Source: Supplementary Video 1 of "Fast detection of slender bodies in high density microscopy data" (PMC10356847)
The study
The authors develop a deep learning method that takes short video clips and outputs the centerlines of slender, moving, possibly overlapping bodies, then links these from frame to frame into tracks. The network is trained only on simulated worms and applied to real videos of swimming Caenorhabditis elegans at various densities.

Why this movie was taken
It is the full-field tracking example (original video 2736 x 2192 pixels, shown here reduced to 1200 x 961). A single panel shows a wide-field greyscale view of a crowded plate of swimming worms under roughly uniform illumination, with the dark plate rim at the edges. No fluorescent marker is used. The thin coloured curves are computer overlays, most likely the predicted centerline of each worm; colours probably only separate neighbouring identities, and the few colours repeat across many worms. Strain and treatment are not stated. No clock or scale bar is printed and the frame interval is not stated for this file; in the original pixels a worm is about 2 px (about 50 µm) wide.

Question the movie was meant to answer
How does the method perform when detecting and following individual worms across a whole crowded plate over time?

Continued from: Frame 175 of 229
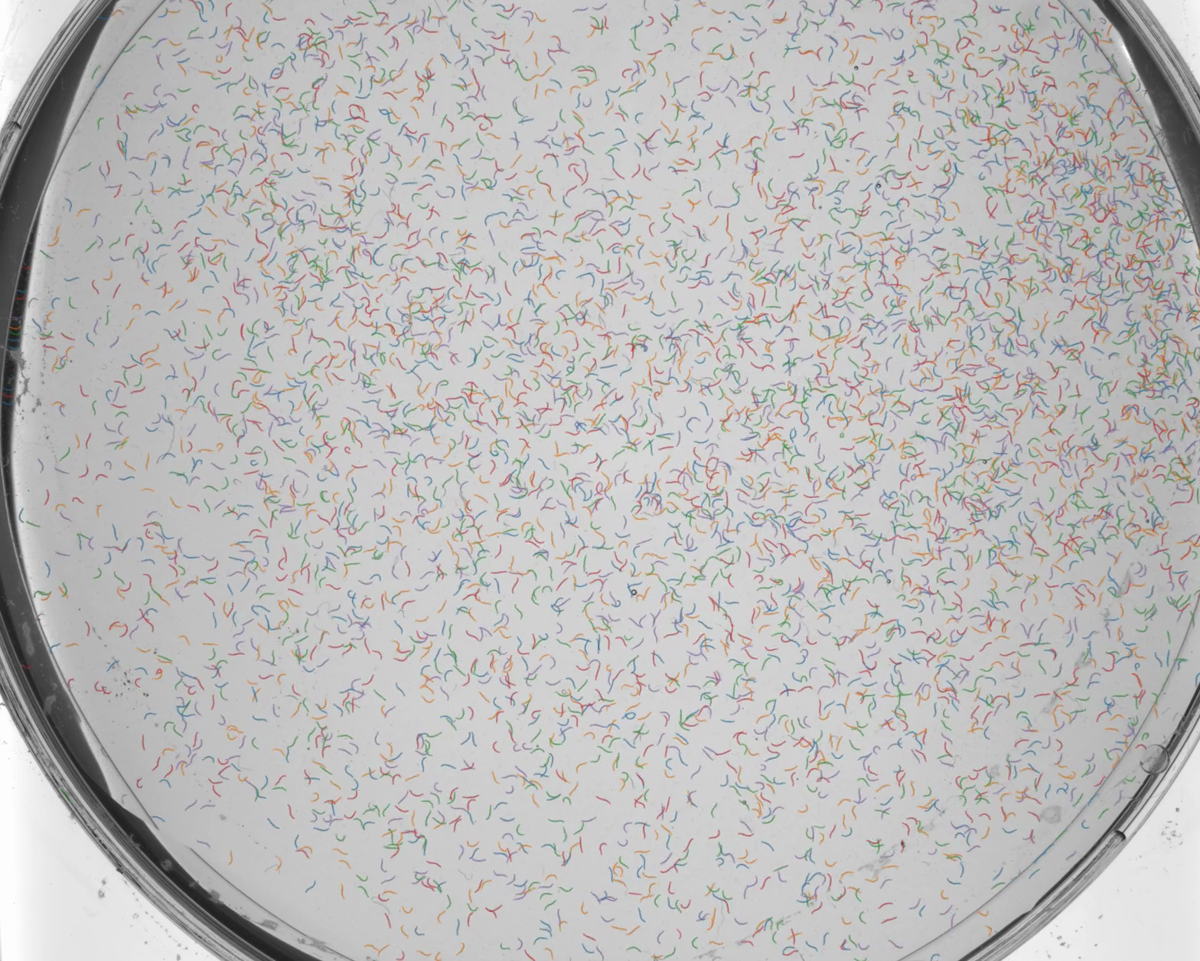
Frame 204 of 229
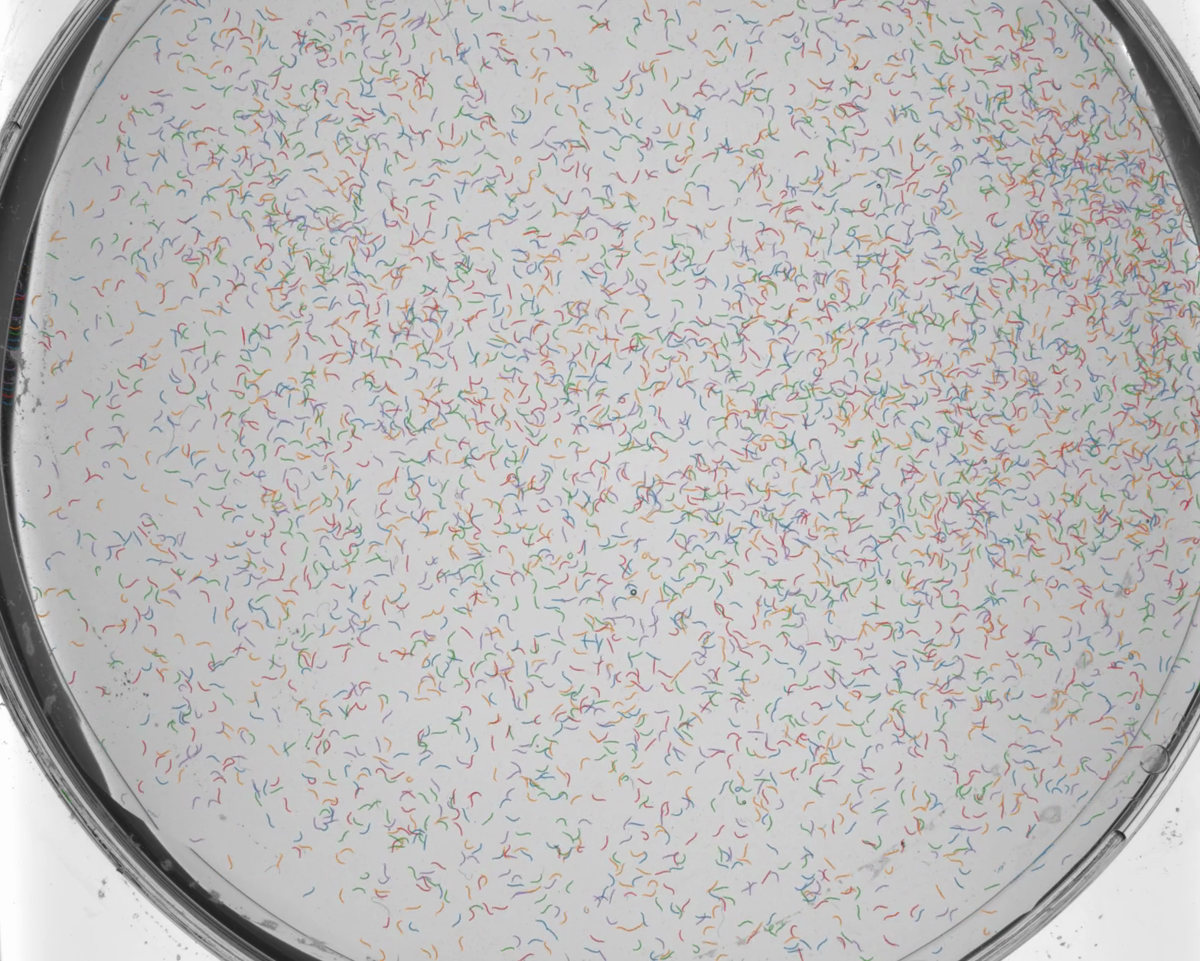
The worms are still swimming in the same state: bodies keep their usual beat, even in the dense crowd by the rim, while that crowd and the sparse zone opposite stay in place.

Gravity may help these density differences last. *C. elegans* is slightly denser than water, so swimmers in other studies sink and bump along the bottom [PMC8439010]. Here they probably beat in a thin layer near the floor of the dish, where drag is higher and there is little depth in which to mix. This would also make crossings frequent, as bodies bump or slide over one another, but the view from above cannot show depth.

At a crossing, each worm's continuing bending wave is probably a better guide to its identity than its size, since the animals look so alike. Because a worm advances so little per beat, its position also changes slowly and predictably. Separate worms keep the same overlay label through successive bends, whereas labels drop out or change more often where bodies touch; with only a few repeating labels, a swap between two worms sharing one would go unseen. The small ring near the middle remains unchanged, supporting the reading that it is not an actively swimming worm.

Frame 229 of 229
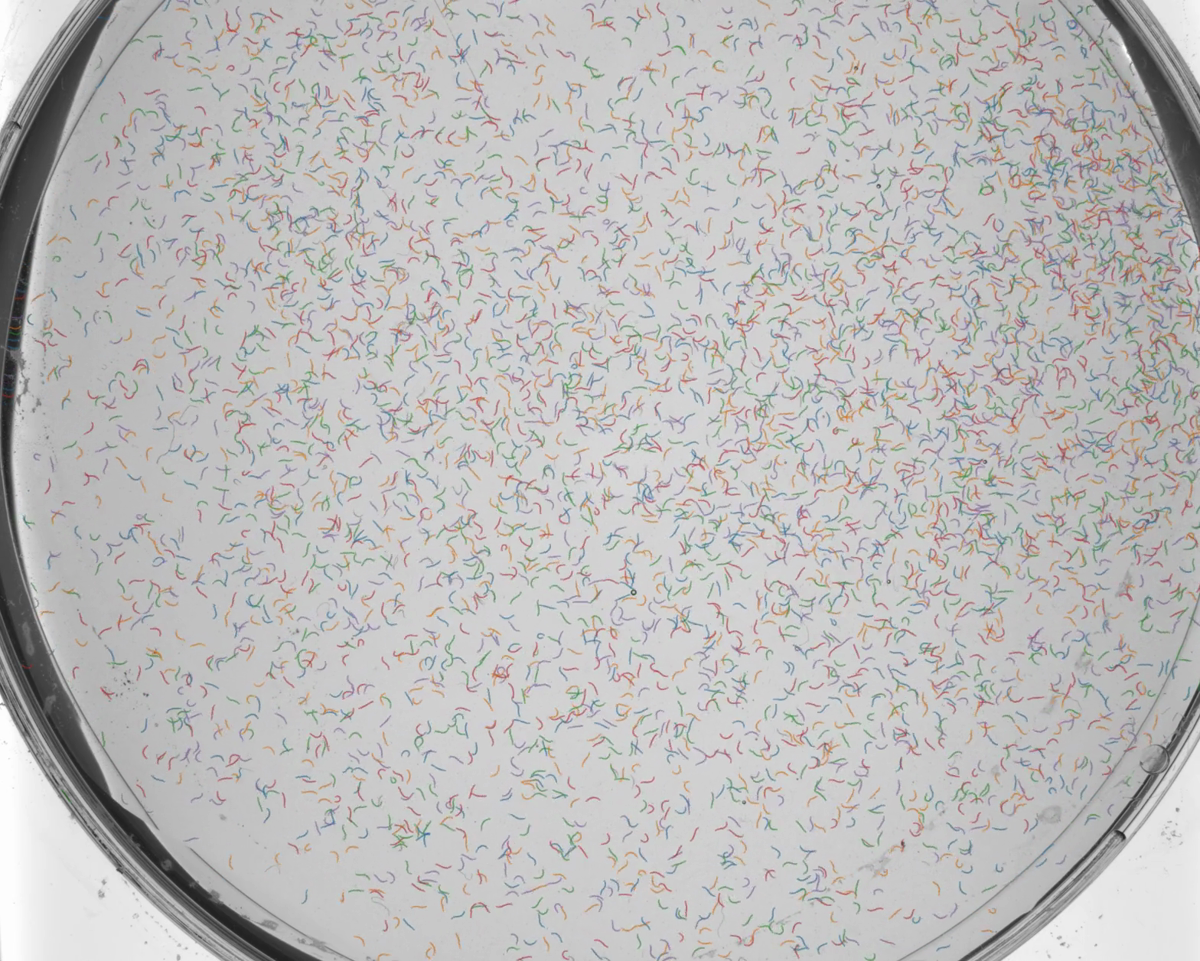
The worms finish the movie as they began it, still bending out of phase and mixing only locally. About 23 beats have passed at a steady rate, yet the crowd by the rim and the sparse opposite side remain. The finer pattern has turned over: patches about a worm long that held from one interval to the next no longer match the start, as expected when a worm followed that long has moved about two body lengths.

Near the sparse rim, one small knot of overlapping bodies stays in place, then loosens into separate worms that are still bending. Most of its members carry the same overlay labels throughout, so the same individuals probably remain, although one or two bodies in the knot have no centerline. A dark particle beside it might have held them, but slow dispersal at a tenth of a body length per beat is enough to explain it.

A few centerlines lie within the dark rim and are probably reflections or false detections, not worms leaving the liquid. Overall, sustained individual swimming coexists with a nearly fixed broad population pattern, and the cause of that pattern remains unresolved.

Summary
The system is a population of *C. elegans*, thousands of worms swimming in a shallow dish of liquid. From other work, each worm swims by contracting body-wall muscle on one side while relaxing the other; motor neurons and stretch feedback carry the bend along the body. Without a clock, times can be given only as frames. At frame 1, C shapes, shallow S shapes, nearly straight bodies and a few tight curls coexisted with no shared heading. From then to frame 229 the worms beat steadily, about one cycle per 10 frames or some 23 cycles in all, largely out of phase. Each advanced only about a tenth of a body length per beat and mostly kept its heading, so a worm followed for 200 frames moved about two body lengths. This explains the two scales of change: the crowd beside one stretch of rim and the sparse opposite side lasted to the end, while patches about a worm long held for an interval but had turned over by frame 229. No widespread paralysis, collective drift or common rhythm appeared; at a typical adult beat rate the movie would last only some 12 seconds, too short to test fatigue.

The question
The movie answers this partly. The method places short, worm-like centerlines throughout the dish, including among overlapping bodies in the crowd, and coverage declines little. The curves follow whole bending cycles from frame to frame. Separate worms nearly always keep their label into the next frame (about 97%), and worms close to a neighbour somewhat less often (about 92%); these are rough lower limits, because bodies that touch are hard to separate. Long tracks of well-separated worms last most of the movie. The labels repeat, so a swap between two worms sharing one would be missed. Some bodies in knots carry no centerline, and a few curves within the dark rim are probably reflections or false detections. Accuracy cannot be measured here, because the curves hide many of the bodies and no manual count is shown. Unmarked full-resolution frames at crossings would be needed.

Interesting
1. The crowd stays beside only one stretch of wall. At the measured advance, crossing the dish would take hundreds of beats, so the crowd must largely have formed earlier, by uneven loading, or by a local attractant or tilt. I am confident of the pattern but not its cause. Re-mixing the worms, then rotating and levelling the dish, would show whether the crowd re-forms and whether it follows the dish or the room.

2. Worms that can be followed beat at the same rate in dense and sparse zones, though crowded ones gain about a tenth less ground per beat. I am fairly sure of the rate and less sure of the slowing, because worms in the tightest overlaps cannot be measured. Repeating this in a thinner liquid layer, with unmarked video, would test whether contacts deflect the worms.

3. One stack of parallel worms in the crowd bends nearly together for about two beats (around frames 92 to 112), while aligned neighbours about a body length apart show no more synchrony than distant worms. Contact between out-of-phase bodies could produce this, or worms already in phase may simply pack together. My confidence in the cause is low. Following pairs from before they touch would show whether phases converge after contact.

